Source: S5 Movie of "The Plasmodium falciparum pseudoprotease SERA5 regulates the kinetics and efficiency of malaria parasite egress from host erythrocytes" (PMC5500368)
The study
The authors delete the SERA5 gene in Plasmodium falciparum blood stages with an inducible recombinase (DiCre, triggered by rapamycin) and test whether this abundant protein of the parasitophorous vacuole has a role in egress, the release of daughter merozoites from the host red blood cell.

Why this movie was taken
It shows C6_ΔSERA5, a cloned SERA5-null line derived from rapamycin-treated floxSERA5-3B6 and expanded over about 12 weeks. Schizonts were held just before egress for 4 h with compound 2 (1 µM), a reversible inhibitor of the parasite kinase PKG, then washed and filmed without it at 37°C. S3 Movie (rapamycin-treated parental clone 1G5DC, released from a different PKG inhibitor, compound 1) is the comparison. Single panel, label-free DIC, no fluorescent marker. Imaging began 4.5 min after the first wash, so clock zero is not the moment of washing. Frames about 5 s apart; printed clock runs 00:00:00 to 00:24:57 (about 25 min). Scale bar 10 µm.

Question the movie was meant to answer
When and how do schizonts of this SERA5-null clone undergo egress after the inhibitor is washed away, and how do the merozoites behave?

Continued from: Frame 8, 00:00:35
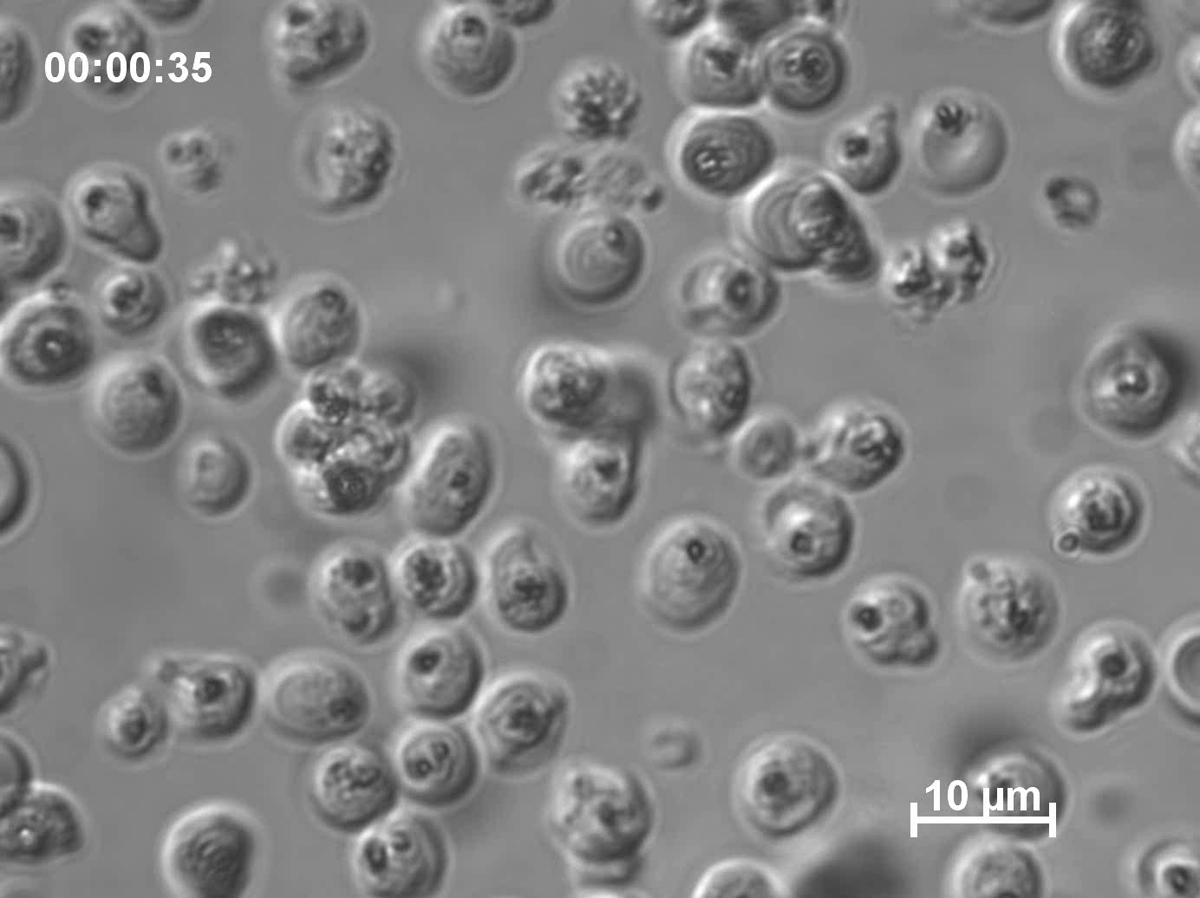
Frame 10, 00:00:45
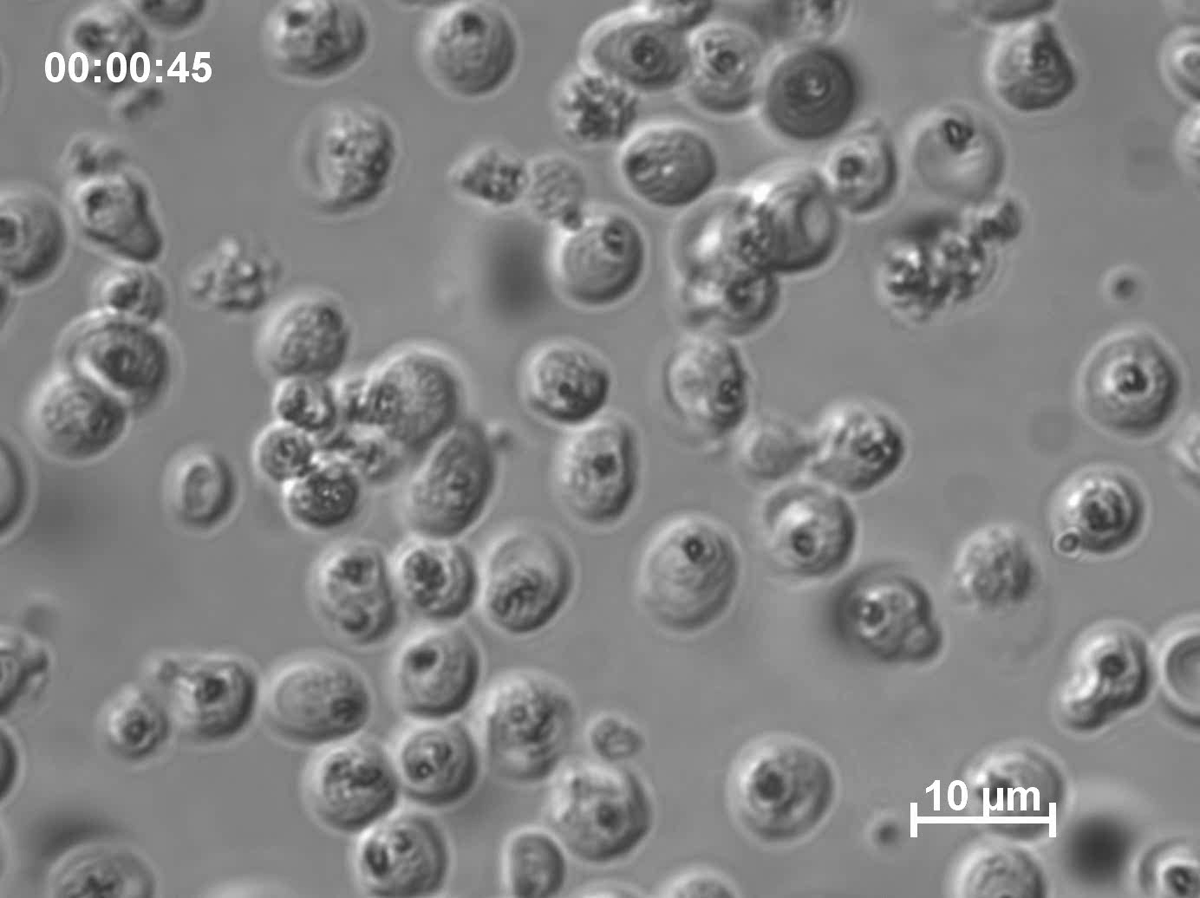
The first probable egress of the movie happens here: a schizont among the right-hand cells loses its host envelope between 00:00:40 and 00:00:45, about 5¼ min after the first wash. It was large and smooth-edged until then; within one frame only a smaller, compact granular mass remains, with at most a faint trace outside it. Neighbours stay in focus, so defocus is unlikely. Such abrupt loss of DIC contrast fits host membrane rupture or permeabilisation with haemoglobin escape, probably after SUB1 discharge and PV membrane breakdown, although neither earlier step was visible. Merozoites have not scattered, suggesting incomplete release, but dispersal may simply lag.

The open cluster at upper right gains a lobe because a small drifting parasite body joins it, not because merozoites disperse. A cell also settles onto the central aggregate, whose lobes now appear as separate, smooth-rimmed rounded bodies; some are probably membrane-bound parasites, weakening my merozoite-clump reading.

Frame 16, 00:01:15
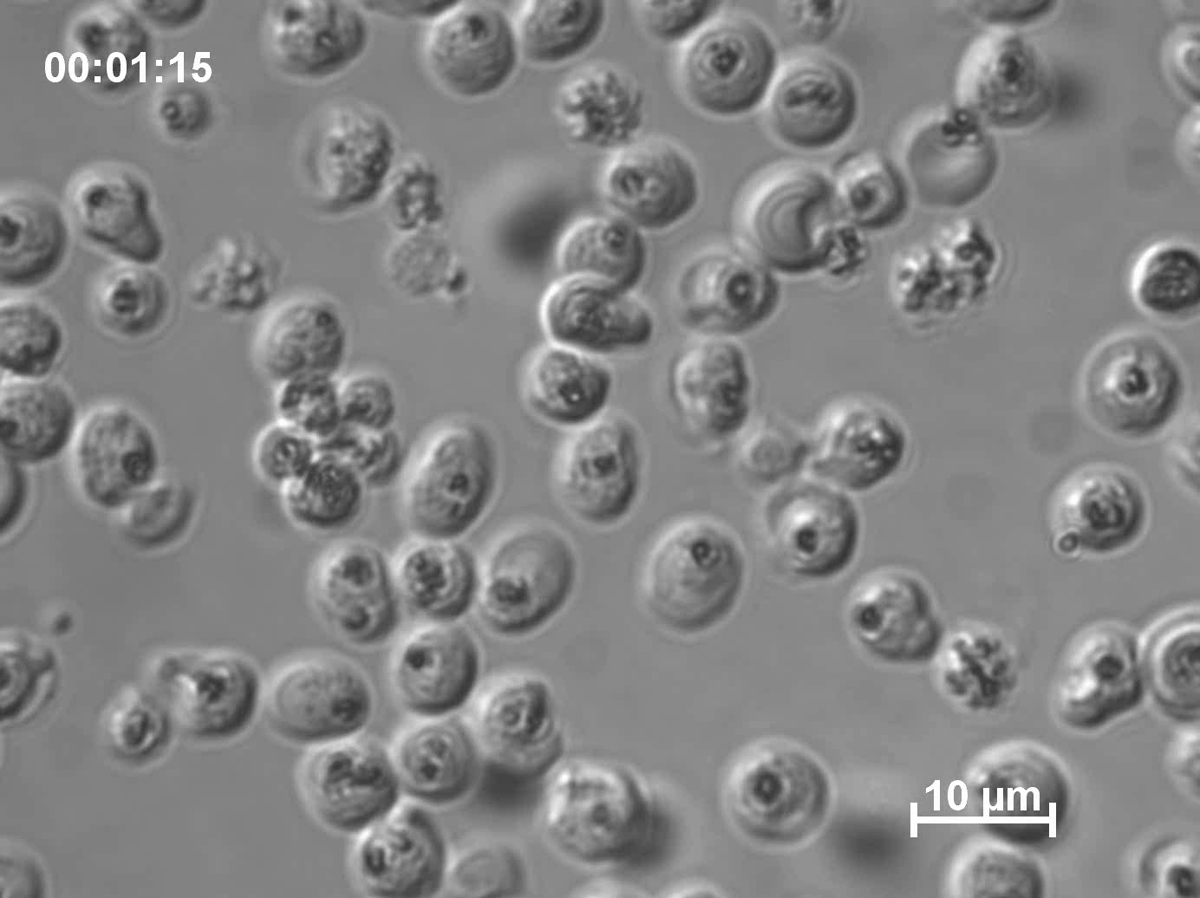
No further schizont clearly ruptures during this half minute, roughly 5¾ min after the first wash, so any egress so far is sporadic rather than a synchronous wave. The freshly released brood moves about 6 µm within 5 s, comes to rest beside an intact schizont, and resolves into distinct merozoites. Such a rapid shift right after the envelope went fits recoil from membrane rupture plus drift, and the place it left is empty, which confirms egress of the schizont that had been there. Its merozoites stay bunched for the remaining 25 s, so this brood is cohesive from the moment of release; the residual body, incomplete PV membrane breakdown or merozoite adhesion could all explain it.

The large cell on the central aggregate rolls across it and away with its membrane intact, so it was a passing neighbour. The smooth-rimmed bodies beneath stay joined, showing firmer attachment among themselves. The paired upper clusters rotate together against a granular cell without scattering, again indicating cohesion but not its dependence on SERA5.

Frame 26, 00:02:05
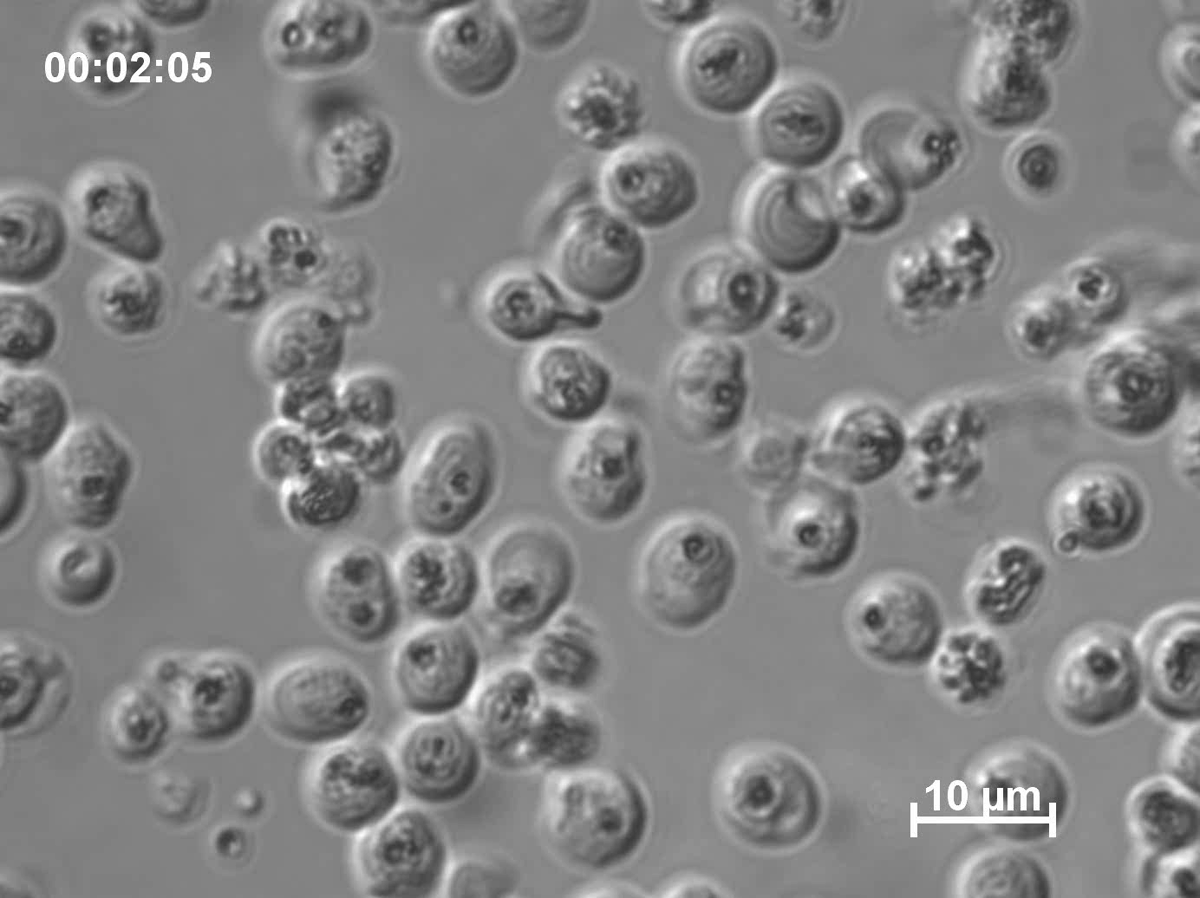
No resident schizont clearly ruptures by about 6½ min after the first wash, so PKG release has not yet produced a visible wave of egress among the cells that can be followed. Freed merozoites nevertheless become more numerous on the right: a loose cluster and a compact oval one appear by 00:01:50 while the neighbouring schizonts keep their envelopes. These parasites drifted in after escaping elsewhere, so they count as egress in the culture but not as ruptures of the cells being followed.

The loose cluster shows individual merozoites with no surrounding host membrane, yet they travel together until they rest against an intact schizont. Cohesion therefore outlasts loss of an obvious envelope, perhaps through merozoite adhesion, residual membrane or the residual body. Faint strands beside the cluster could be extracellular material or defocused debris. At upper left, granular clusters drift together with the loose one without dispersing. SERA5 dependence remains untested.

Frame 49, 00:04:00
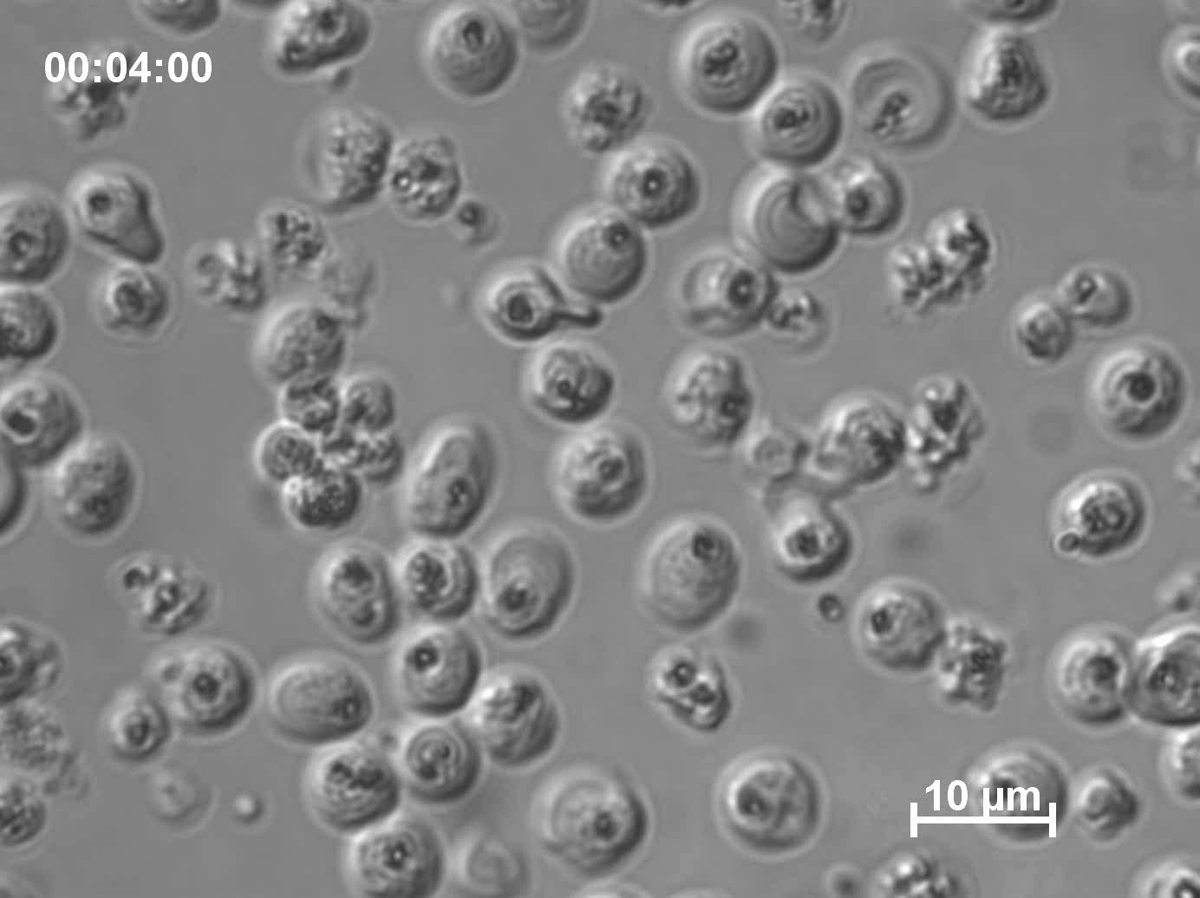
One schizont that had stayed in place at the upper left corner egresses between 00:03:20 and 00:03:25, nearly 8 min after the first wash: its host envelope goes within one 5 s step and a bunched merozoite mass is left about 3 µm away. Most other residents keep a host envelope and compact haemozoin, so PKG release is still acting on single cells rather than as a wave. In the schizont touching the loose merozoite cluster, the contents become coarser and the outline knobblier. PV membrane breakdown making merozoites stand out could look like this, but so could rolling, or merozoites lying over it.

Freed parasites keep passing through, as large blurred aggregates sweep overhead in the medium. They show egress somewhere else or earlier. The compact oval cluster rolls past an intact schizont, travels over 20 µm and comes to rest by about 00:03:00, still bunched. Another cluster settles at lower left. It opens slightly, with gaps between its merozoites, but does not disperse. Such cohesion during transport suggests real tethering, by residual membrane or merozoite adhesion; whether SERA5 loss causes it remains open.

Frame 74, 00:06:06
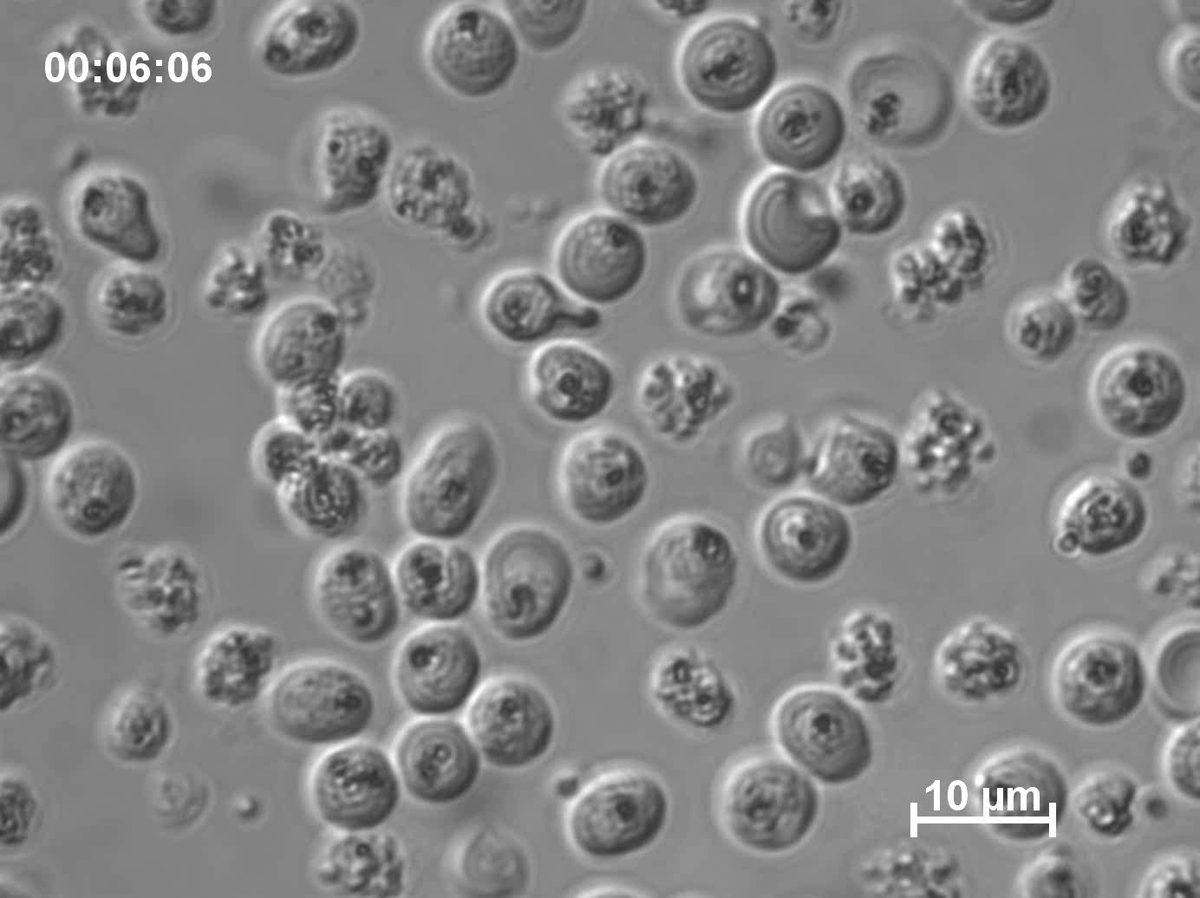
Egress in schizonts that stay in place quickens: at least five lose their host envelope, about 8.6 to 10.2 min after the first wash. One at the left edge goes first, by 00:04:10, then the one below the upper-centre pair by 00:04:15, one at lower left by 00:04:35, one at the base of the lower chain by 00:04:45, and the right-hand schizont touching a loose cluster by 00:05:41. This scatter fits PKG restarting in parasites of slightly different maturity. Four of them look smooth or only coarse until their membrane goes within 5 s. The lower-left one differs: its merozoites stand out inside a clear, persisting host rim for about 15 s before that rim is lost. In other work, merozoites that suddenly become visible within the host mark PV membrane rupture [PMC8167364], so both membranes probably fail in sequence here, whereas in the others no such stage is seen.

In all five, the merozoites emerge as bunches and stay so to 00:06:06, turning or loosening without scattering. Clumping therefore arises at egress itself, probably through PV membrane remnants or merozoite adhesion; only the control can link it to SERA5. The coarsened schizont flagged earlier keeps its envelope, so its texture was not a sign of imminent rupture.

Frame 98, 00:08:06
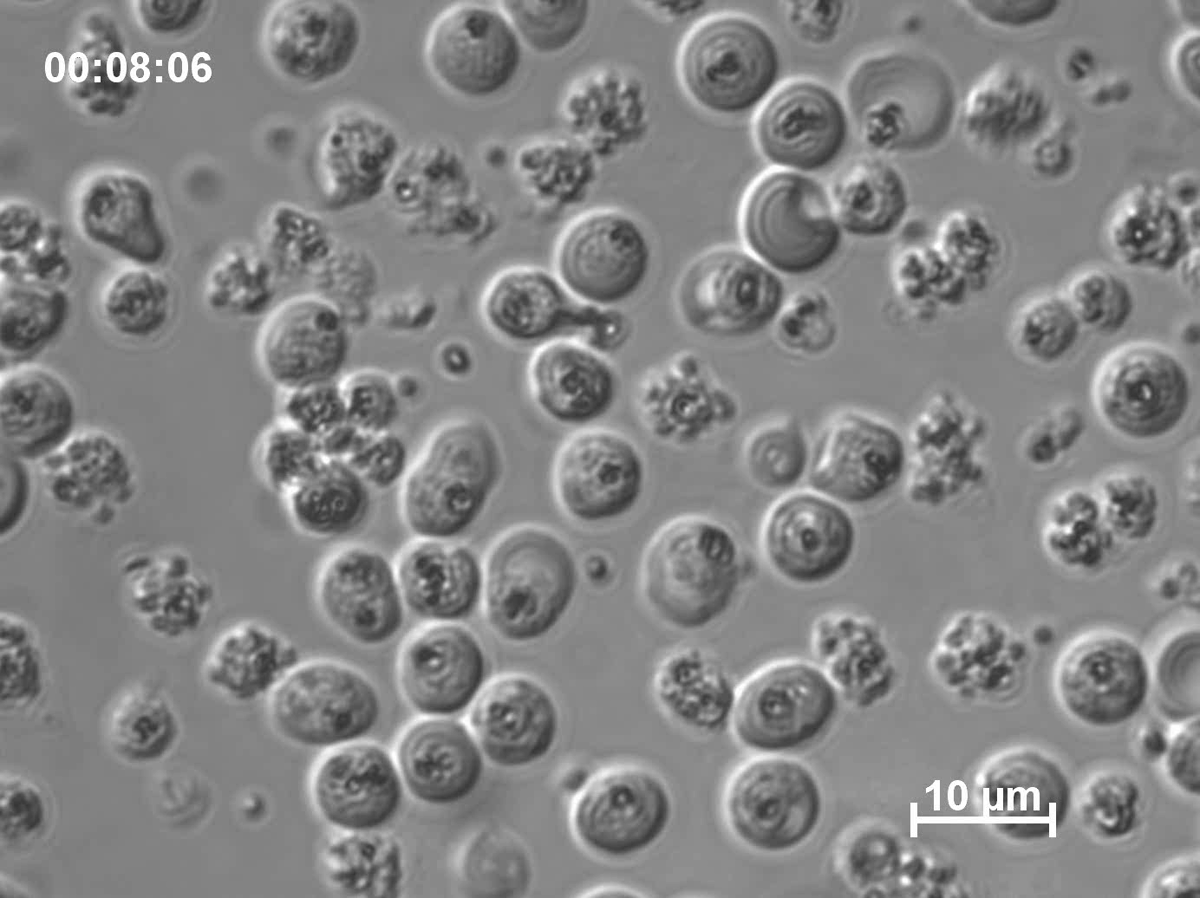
Egress continues in schizonts scattered across the field: at least four more lose their host envelope, about 11 to 12.6 min after the first wash. The one below the upper-centre cluster ruptures by 00:06:46, one at far left by 00:07:06, the right-hand schizont with a small vesicle at its edge between 00:07:26 and 00:07:46, and one at upper right by 00:08:06. The SERA5-null clone can therefore break the red cell membrane, though many neighbours remain enclosed.

The vesicle-bearing schizont is smooth at 00:07:26, lobed and knobbly by 00:07:46, then two touching merozoite clusters at 00:08:06. It may have been doubly infected, or one brood may have split. Earlier-freed clusters loosen slightly, and one opens like a rosette around a dark centre, probably the residual body, yet most merozoites stay bunched. Rupture takes seconds, whereas separation is incomplete after minutes, suggesting persistent tethering or trapping by membrane remnants. Its dependence on SERA5 remains untested.

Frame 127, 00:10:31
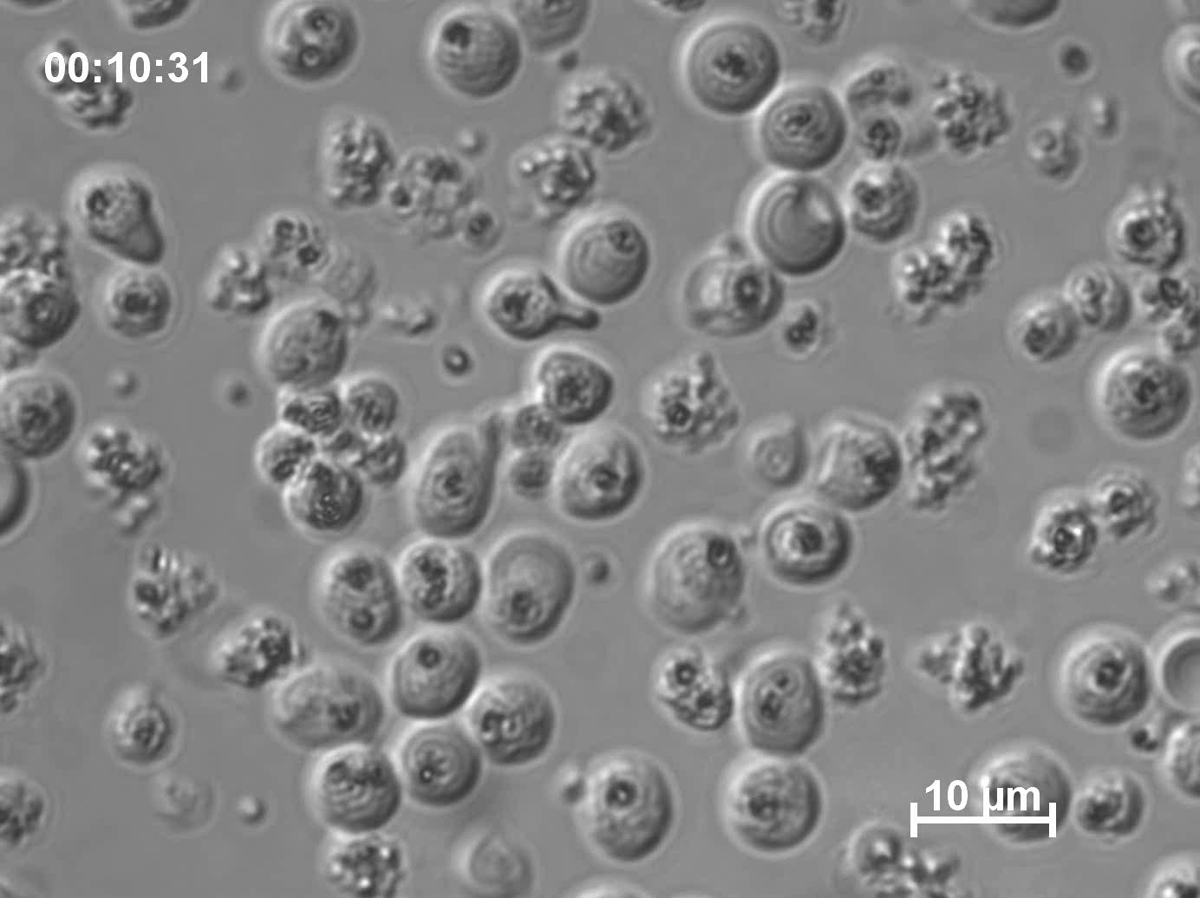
Egress continues only sporadically in the SERA5-null clone between about 12.6 and 15 min after the first wash. The clear case is the granular schizont at upper left: a smooth edge still bounds part of it at 00:10:06, but by 00:10:31 it is a bare, knobbly merozoite cluster, consistent with rapid loss of its remaining envelope. Most schizonts stay enclosed, so recovery from the PKG block is uneven, probably because of differing maturity or viability. The large, pale cell at upper right has new bodies drifting over it, but its own faint shading is the same as in the first minute, so it is not seen to lyse; it was already thin or low in haemoglobin.

Freed merozoites loosen slowly: the round cluster at lower right becomes ragged, and the far-left one extends a short tail, yet neither scatters. Some aggregation is also acquired after release. Small drifting bodies merge with the elongated cluster beside the angular schizont by 00:10:31, so cluster size alone does not measure one brood's incomplete dispersal.

